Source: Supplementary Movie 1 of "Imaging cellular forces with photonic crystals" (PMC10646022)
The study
The authors culture cells on a soft hydrogel film (about 24 µm thick, 20 kPa, collagen-coated) containing regularly spaced silica nanoparticles. The film reflects a structural colour that depends on its local thickness, so vertical deformation can be read from an ordinary colour microscope image.

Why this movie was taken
It is the time-lapse example of the method. MDA-MB-231 human breast cancer cells were seeded on the film and imaged in reflected white light with a 10x objective, one image every 3 min. No drug and no fluorescent label is used. The colour comes from the film, not from the cells: undeformed film is green; a shift towards blue means the film is pushed down (thinner), a shift towards yellow-orange or red means it is pulled up (thicker). Single panel; the printed clock runs from 0 to 33 min. Imaging is said to begin about 30 min after seeding, but how this relates to the printed zero is unclear. No scale bar is visible in the frames supplied.

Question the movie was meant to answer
Does the film's colour change over time after cells are seeded, and if so where and how?

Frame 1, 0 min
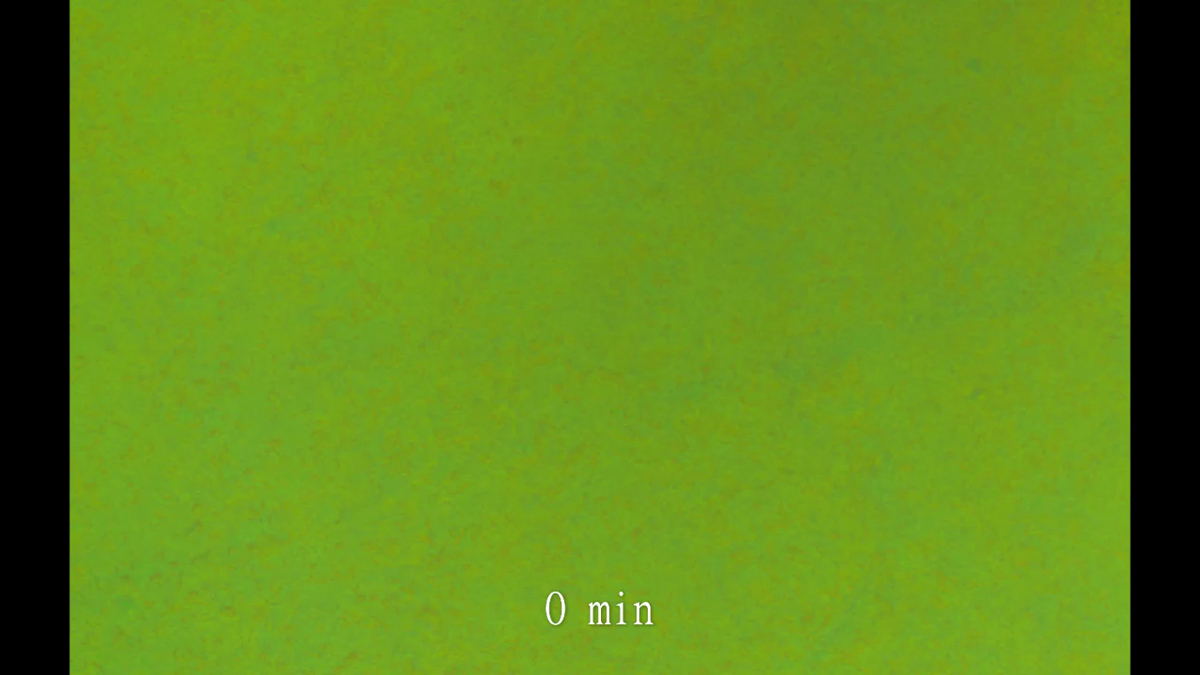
MDA-MB-231 cells, a mesenchymal-like and invasive breast cancer line, are meeting a soft, collagen-coated gel that acts as both their foothold and the force gauge. In such cells generally, integrins such as α2β1 bind collagen and recruit talin and vinculin, which couple the adhesions to actin. Actin polymerisation then spreads the cell edge while myosin II pulls inward on the adhesions. Because tension runs from low adhesions at the rim up over the cell body, an adhering cell tends to lift the gel at its periphery and press it down further in, as measured under HeLa cells (PMC8042066). The film turns that vertical component into a change of reflected colour, so the experiment asks when and where newly seeded cells begin to load their substrate.

At clock zero the film is close to rest: its resting colour extends across the field, with fine speckle, a gentle broad gradient and only a few very faint, small thinned marks, barely above the speckle and without rims. The gradient spans far more than a cell, so it probably reflects illumination or film thickness. No cell outlines can be made out, so a few cells may be making first contact while others have not yet landed here, or are attached but pulling too weakly to register. This frame serves as the baseline for later deformation.

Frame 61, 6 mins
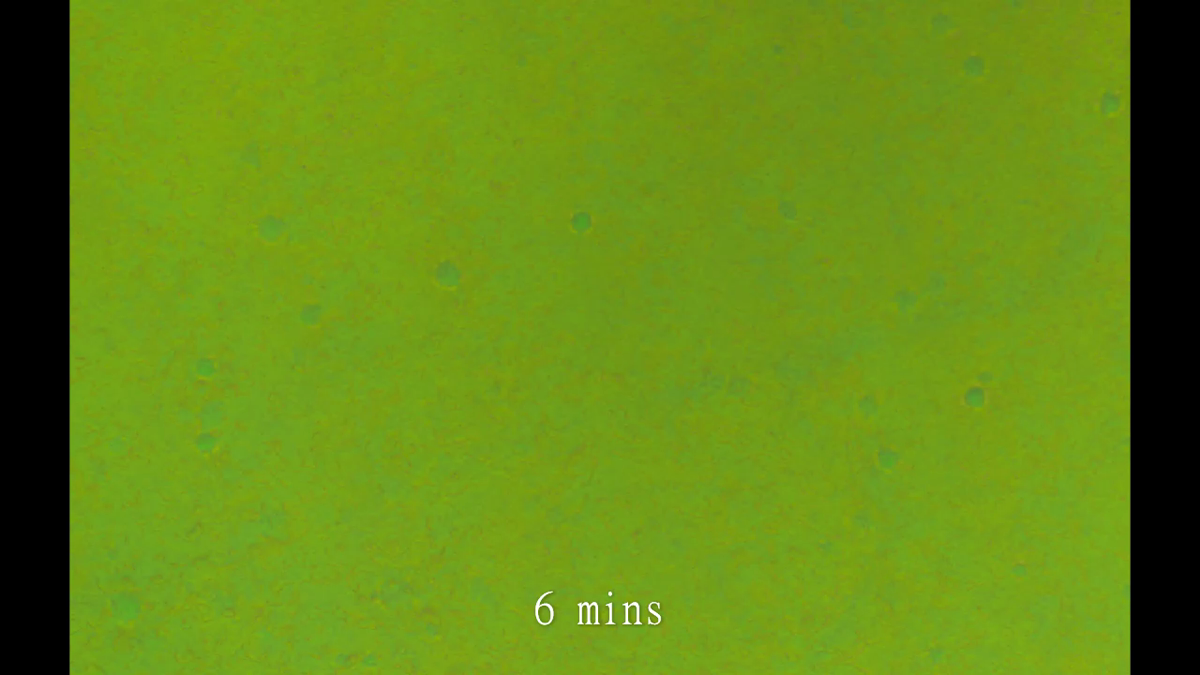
Individual cells are now loading the gel, each pressing down a small round patch beneath it. Faint dots at 3 min become more than a dozen distinct thinning spots by 6 min, growing in place, which fits attached cells strengthening their grip better than cells drifting past. The clearest spots also have a thin, incomplete and still weak rim shifted towards thickening, so the gel there is probably pulled up at the cell margin while the centre is pushed down.

The round footprints suggest cells that have barely spread and have no front or rear yet. Probably, new integrin adhesions are linking to the contractile actin cortex, whose tension lifts the contact edge and squeezes the cell body downward. Cell weight alone should be far too small to dent a 20 kPa gel, since it amounts to only a few millipascals in fibroblasts (PMC10799850), although some contrast could come from light refracted by the rounded cells. Spot strength varies, so the cells are engaging out of step.

The cell-free gel also shifts slightly towards the thickened colour, right across the field. A change that broad is not cell traction; the film may be swelling or the illumination drifting, so each footprint has to be judged against the gel beside it.

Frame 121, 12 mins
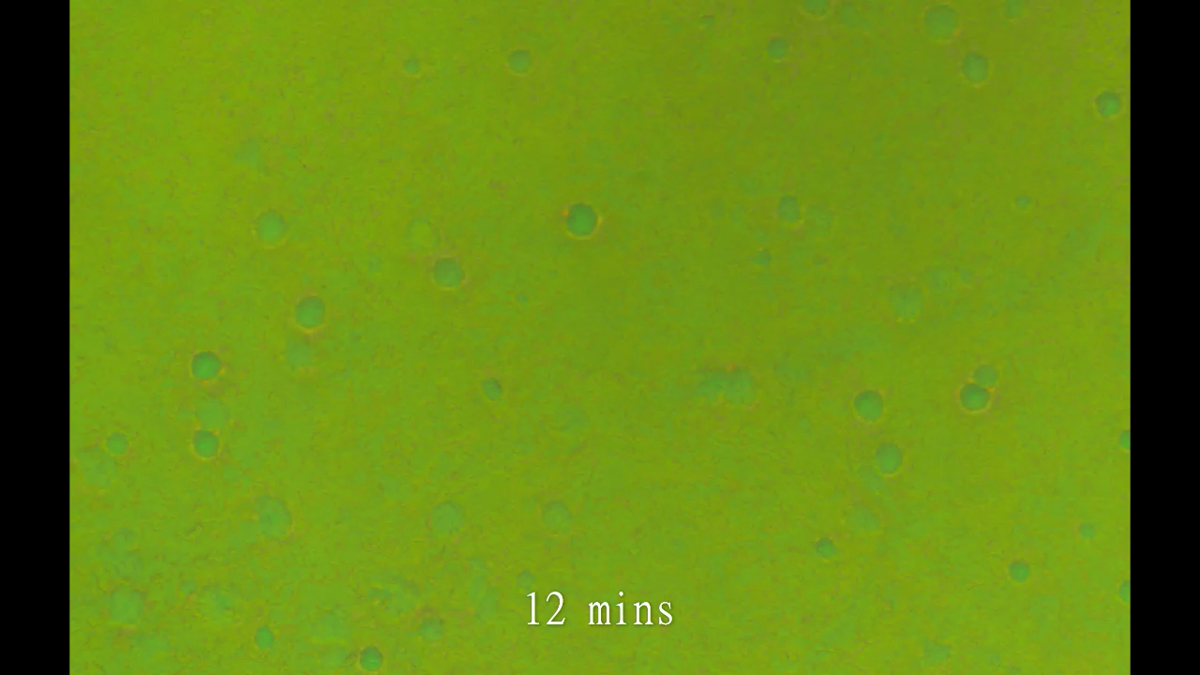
The cells are widening their grip on the gel, and some already pull harder at one point of their margin than elsewhere. Established footprints grow where they lie, and the thinned disc under the central cell widens by roughly half, so its loaded area more than doubles in 6 min. Its thickened rim now runs around much of the edge but is uneven: one spot strengthens from 9 to 12 min and is about twice as strong as the next. Weak lifted points also appear at the two corners where a touching pair of cells meets on the right. Probably, Arp2/3-driven actin assembly is pushing the contact edge outward, while adhesions gripping better at a few places take more of the cortical myosin tension. Growth from a small spot favours an expanding contact over refraction by an already full-sized round cell, though refraction could still contribute.

More cells join by 9 min and strengthen by 12, starting as small spots, so cells seem to follow a similar course out of step. Not all progress evenly: one cell on the right has a compact, rimmed footprint at 9 min but a paler, ragged one at 12. It may be spreading its load over scattered adhesions, or partly letting go.

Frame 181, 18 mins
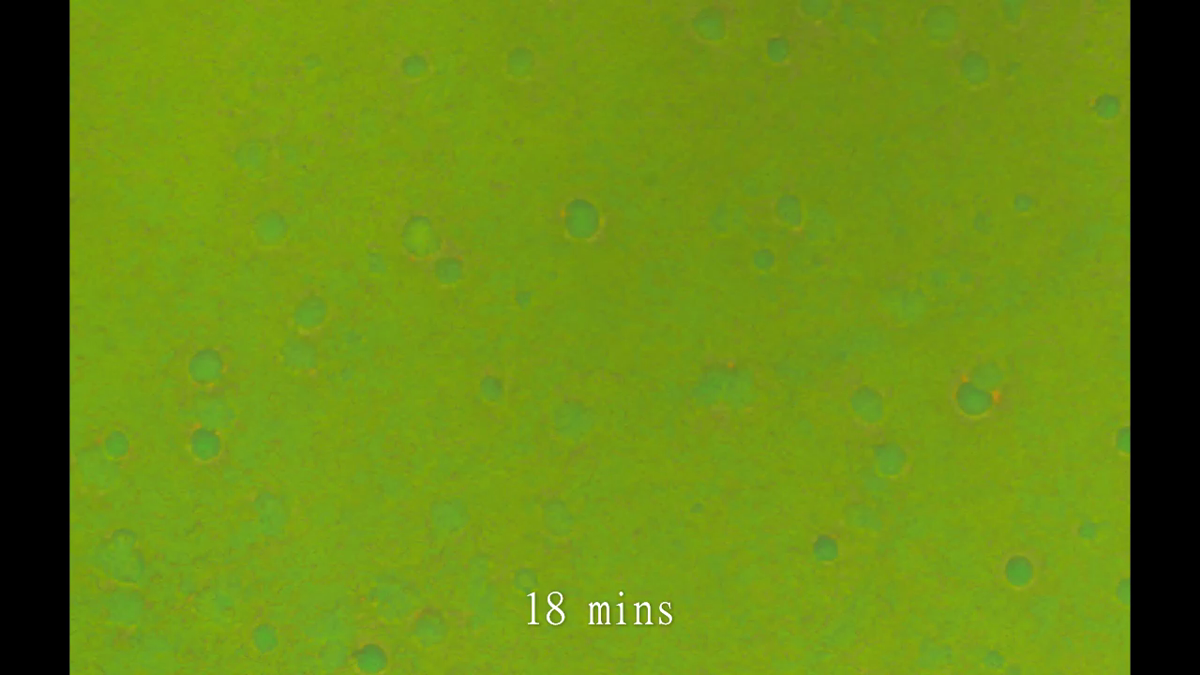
Traction keeps gathering at a few points on the cell margins. It is clearest in the touching pair on the right: the gel lifts strongly at the two corners where the cells meet, faint at 12 min, stronger at 15 and strongest on the outer corner at 18. Probably, adhesions cluster and mature there as actomyosin tension rises, though two overlapping rims pulling on the same gel could also add up. The central cell shows that such pull can fluctuate: by 15 min its thinning weakens by about a third and its strongest lifted spot by half, and by 18 both partly recover, with the lift back at the same place. The pair does not weaken at 15 min, so this dip belongs to the cell and not to the whole image. The central cell's footprint meanwhile becomes larger and slightly less round.

The population remains out of step. Two lower-right cells deepen and widen their footprints, and a new one strengthens at the upper edge, while several early footprints, including the one left of the pair, grow paler without shrinking much. Those cells may be flattening and turning their pull sideways, which this vertical readout would largely miss, or relaxing; paling alone does not show detachment.

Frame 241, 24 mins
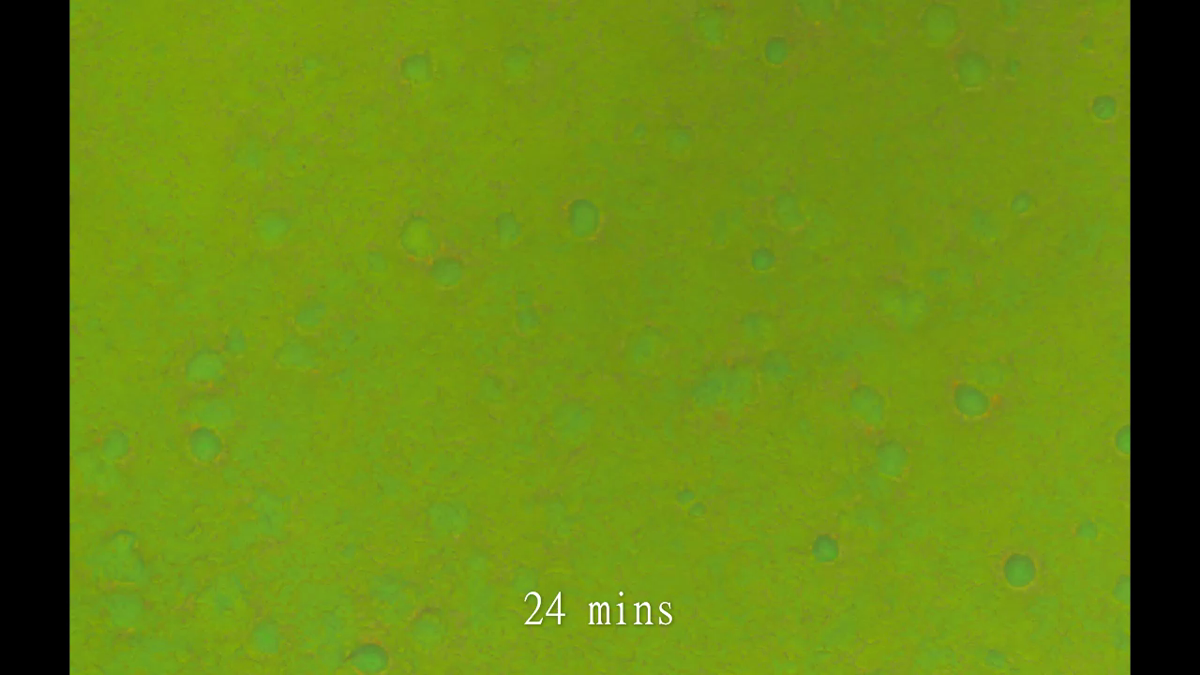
Loading is passing from cell to cell: a second group of cells begins to press on the gel while several early cells give up much of their vertical pull. New footprints appear around the central cell and to its right. One above and to the right of it grows from a dot at 21 min to a clear disc, still almost without a rim, at 24, repeating the course seen earlier, while others are already broad but pale at 24.

Among older cells, a compact footprint below and left of centre fades by 21 min to a pale patch, and the central cell's thinning and lifted rim weaken a little although its disc hardly changes width. Myosin tension may be falling, or flattening may be turning force sideways; a footprint that keeps its size while it pales cannot separate the two. In fibroblasts spreading on pillars, traction also rises sharply and then relaxes gradually (PMC2581916).

In the touching pair, the outer-corner lift persists at 21 min but drops by 24, as the paler partner fades further, while the opposite corner keeps its lift and a third spot starts on the margin away from the partner. This fits adhesion turnover moving the load, or loss of the partner's added pull. The rounded lower-right cell still holds a deep, rimmed footprint, so the decline is not field-wide.

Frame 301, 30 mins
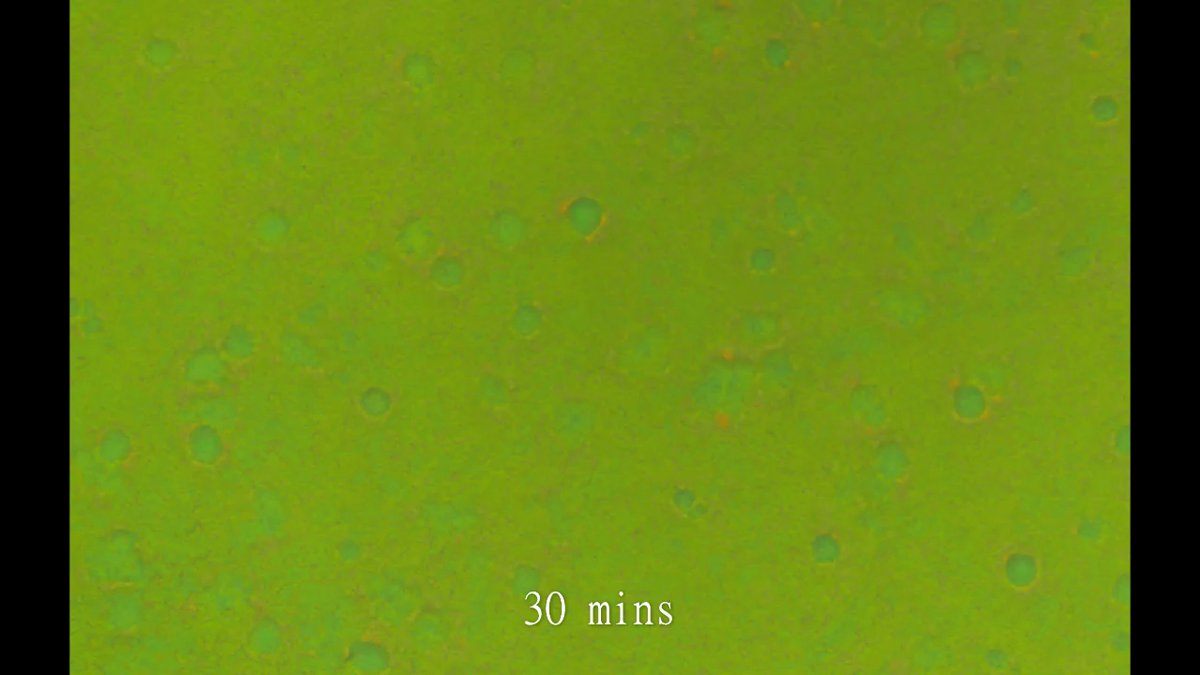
A few cells now pull harder on the gel through discrete points on their margins, while most older footprints hold or keep paling. The central cell's rim strengthens by 27 min although its disc hardly widens; by 30 the lift concentrates on two roughly opposite sides. In the broad, pale cluster right of centre, lifted spots on opposite edges, both weaker at 24 min, strengthen by 27 and are intense at 30. Probably, adhesions there are maturing under myosin II tension and actin bundles are linking them across the cell, since a cell's pulls must balance. In the cluster, neighbouring cells could also be pulling against each other.

The touching pair moves its load instead of recovering it. The outer-corner lift that dropped at 24 min stays weak, the opposite corner becomes the strongest, and the third spot, on the darker cell's margin away from its partner, strengthens by 27 min and persists at 30. Points rising elsewhere as an old one stays down favour adhesion turnover over a brief pause in the whole cell's contraction.

Recruitment continues. A cell below and left of centre goes from no visible footprint at 24 min to a small spot at 27 and a disc at 30, and one at upper left grows from a faint dot at 24 to a disc at 27 and a wider one at 30.

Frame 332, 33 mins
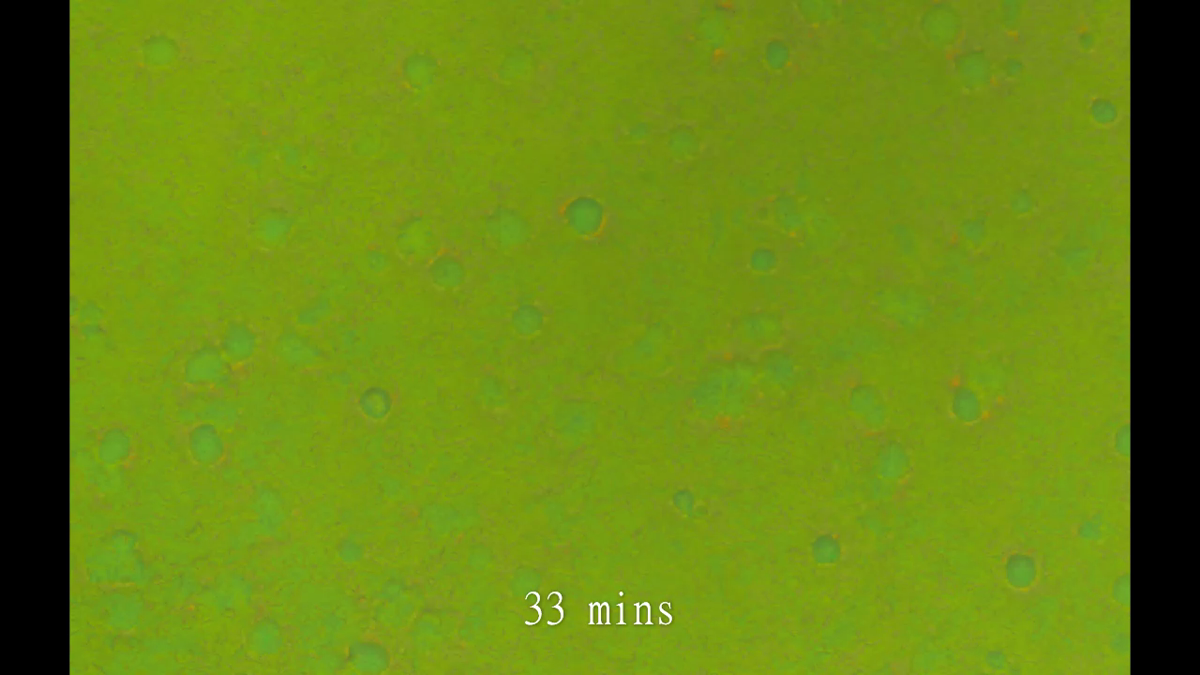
Most cells hold their downward load over these 3 min, but their lifted points keep shifting. The broad cluster right of centre loses much of its upper lifted spot while the opposite one weakens but persists, and the central cell's two-sided lift eases into thinner arcs around a still-deep, slightly rounder disc. In the touching pair, by contrast, the lift at the corner opposite the old outer one strengthens, and the third spot persists, as the darker cell's footprint narrows. Such changes probably reflect fluctuating myosin II tension and adhesion turnover, so the strong points at 30 min were not all lasting anchors. Contractions in spreading fibroblasts can repeat about every 20 s (PMC2581916), which images 3 min apart would miss.

One cell below and left of centre changes differently: its disc, about evenly thinned at 30 min, becomes a ring, with the middle back near the resting state and a lifted rim outside. Its downward load may have moved toward the periphery as the cortex reorganised. Light refracted by a rounded cell is a strong alternative, because the middle also turns brighter, as it does in other footprints, and one frame cannot decide.

Overall, the film does change: localised, cell-sized loading begins out of step and keeps fluctuating, on top of a slow shift across the whole field.

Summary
MDA-MB-231 cells turn attachment into force: in such cells, integrins grip collagen, actin spreads the contact edge, and myosin II tension pulls the gel up at the margin and presses it down further in. The film reports only this vertical part. At 0 min the gel was nearly at rest, with a few faint marks. By 6 min more than a dozen cells pressed small round patches into it, and by 12 min many footprints had widened in place, the clearest with uneven lifted rims. By 18 min, lift had gathered at a few margin points, notably where two cells touched. Most strong footprints began by about 9 min, but a second group started at 21 to 24 min while several early ones paled. By 30 min a few cells pulled through strong, roughly opposite points, some of which weakened by 33 min, while the touching pair moved its lift from one corner to other points. The population never reached a common steady state. Adhesion maturation and turnover probably drive these changes, but neither was imaged.

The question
Yes, the film changes locally and over time. Compared with 0 min, the 12 min frame shows scattered cell-sized discs of thinning, many with thickened rims. The 18 and 30 min frames add concentrated lift at cell margins and contacts, and 33 min shows that these points can change within 3 min. The cell-free gel also drifts slowly towards the thickened colour, fastest in the first 12 min. That drift is field-wide, so it is probably swelling or illumination, and the cell signal is the local contrast on top of it. The movie answers where and when clearly, since most of the gel between cells shows no such local pattern. It answers how only partly: the pattern fits cells pulling up at the edge and pressing down in the middle, as measured under adhering HeLa cells (PMC8042066), but cell outlines and adhesions are not seen, sideways force is largely missed, refraction may contribute, and no drug tests myosin.

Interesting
First, one footprint, below and left of centre, turns from an evenly thinned disc at 30 min into a ring with a middle near rest at 33. This could be a brief stage of cortical reorganisation. Confidence is low, because its middle also brightens, as in many other footprints, and refraction could mimic the change; imaging actin and cell height alongside the film, then removing the cells, would test it.

Second, strong lifts often occur in touching or clustered cells, at 18, 30 and 33 min. Neighbours may reinforce each other's pull, or their rims may simply add. Confidence is low to moderate, since the central cell also forms strong points alone, and the pair later gains one away from its contact; compare isolated cells with micropatterned pairs.

Third, some footprints stay compact and comparatively deep, as in the lower-right cells from 18 to 33 min, although one of them lightens by about a third, while others turn broad and pale. Cells may differ in contractility or spreading. The difference is clear, its cause uncertain; image paxillin and phosphorylated myosin, and inhibit myosin with blebbistatin.

